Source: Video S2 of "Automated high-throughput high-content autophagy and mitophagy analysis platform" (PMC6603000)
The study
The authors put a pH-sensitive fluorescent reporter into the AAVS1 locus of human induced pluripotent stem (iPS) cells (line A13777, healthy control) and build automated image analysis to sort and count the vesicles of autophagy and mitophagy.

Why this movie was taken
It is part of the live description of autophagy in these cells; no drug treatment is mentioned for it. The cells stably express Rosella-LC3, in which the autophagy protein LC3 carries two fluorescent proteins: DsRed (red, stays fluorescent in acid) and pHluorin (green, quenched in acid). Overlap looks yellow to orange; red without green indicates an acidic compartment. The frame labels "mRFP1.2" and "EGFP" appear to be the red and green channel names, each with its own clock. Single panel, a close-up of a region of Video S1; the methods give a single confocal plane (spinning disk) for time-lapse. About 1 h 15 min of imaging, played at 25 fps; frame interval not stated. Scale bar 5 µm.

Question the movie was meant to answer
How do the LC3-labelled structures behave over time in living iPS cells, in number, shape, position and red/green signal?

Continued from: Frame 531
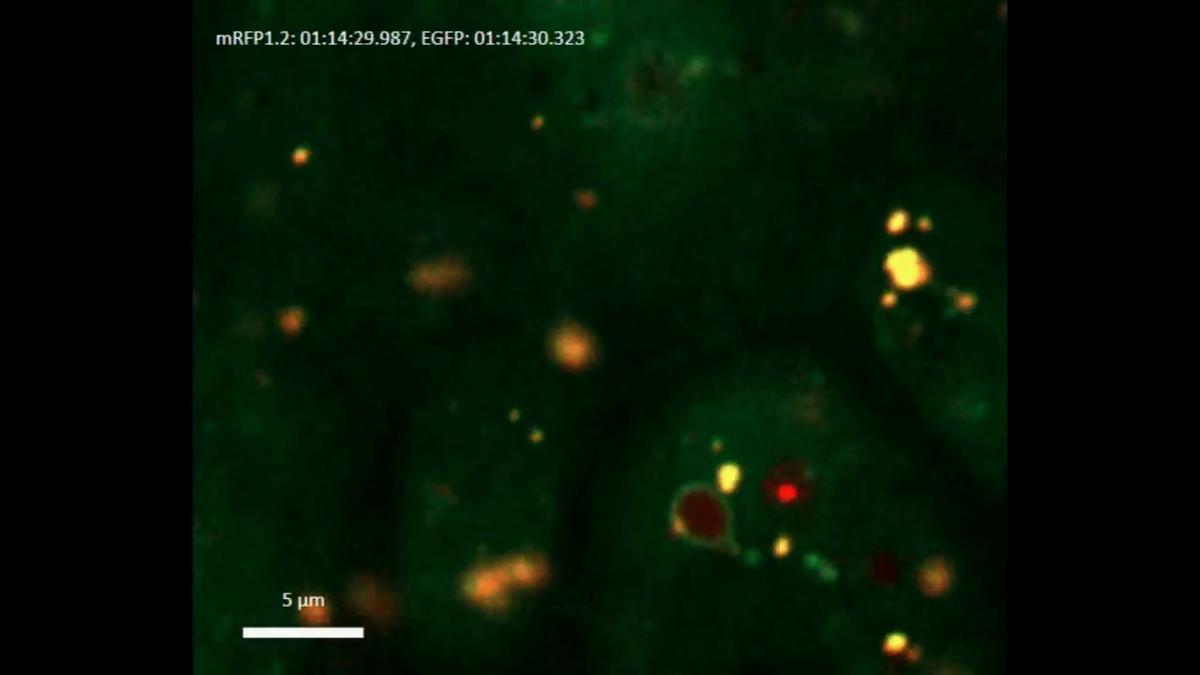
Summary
Human iPS cells run basal autophagy: LC3 joins forming autophagosomes, which fuse with lysosomes. Acid then quenches pHluorin and spares DsRed. From the start the cells hold diffuse LC3, pHluorin-rich puncta, mixed-signal bodies and DsRed-dominant compartments. Small bodies move by micrometres, probably on microtubules, while clusters meet and part; a smooth rod seen from about 51 minutes pinches into lobes by 67 and splits by 70:15. A pHluorin-rimmed vacuole appears at about 19:15, which the authors label an autophagosome, and it comes and goes with focus.

By 26:15 an early autolysosome comes into view above the presumed nucleus, with a DsRed-rich lumen and a pHluorin rim. It changes shape, fades from 51:45 to about 57:30 and recovers, and keeps this state to 74:30 with about half its first DsRed brightness. A late autolysosome with a bright DsRed spot stays nearby; the two touch at 27:00 and 48:45 and part. A mixed-signal body repeatedly contacts the early one without losing pHluorin. From about 40 minutes dark gaps open and the cells stand out separately, because they draw apart, the plane shifts, or both. No clearly tracked vesicle lastingly acidifies.

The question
The movie answers partly. Position and shape are clearest: small bodies travel, clusters regroup (0:00, 20:45, 28:00), and soft compartments stretch and round up (45:00, 74:30). Signal states are also clear: 28:00 shows a pHluorin-rimmed vacuole, an early autolysosome and a late autolysosome together, and the last two persist at 74:30. Number is not answered, because vesicles enter and leave a single optical plane, cell borders and focus change late in the movie, and saturation hides both borders and changes of signal ratio. The order of stages is not shown either: it is inferred from different vesicles, since none is followed from formation through acidification. Without an inhibitor of lysosomal acidification, flux and rate also stay unknown.

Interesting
First, LC3 apparently stays on the outer rim of an acidic compartment for about 48 minutes, although little LC3 is thought to remain on autolysosome outer membranes (PMC6526816). Removal by ATG4 may be slow, or LC3 may be conjugated directly to a single membrane. I am fairly sure of the persistence, unsure of the cause. Photobleaching the rim would test turnover; losing ATG16L1's WD40 domain or the FIP200 complex would separate the routes (PMC5813257).

Second, mixed-signal bodies touch acidic compartments repeatedly without visible quenching. They may be fusion-incompetent autophagosomes or reporter aggregates, as LC3 forms with p62 in autophagy-deficient cells (PMC6625982). Fusion without prompt acidification is also possible, since some LC3 vesicles carrying LAMP1 stay neutral in other cells (PMC8732932). The lack of quenching is fairly secure; true membrane contact is not. Correlative electron microscopy, LAMP1 and p62 staining and a lipidation-deficient LC3 (G120A) could distinguish them.

Third, the 3 µm pHluorin-rimmed vacuole gathers pHluorin-rich puncta, and at first its rim is about 1.7 times as bright as the cytosol. It could be a macropinosome or phagosome acquiring LC3 rather than an autophagosome. The rim is fairly secure early on, patchy later; the origin is a guess. Fluid-phase dextran, volume imaging and FIP200 loss would test it.

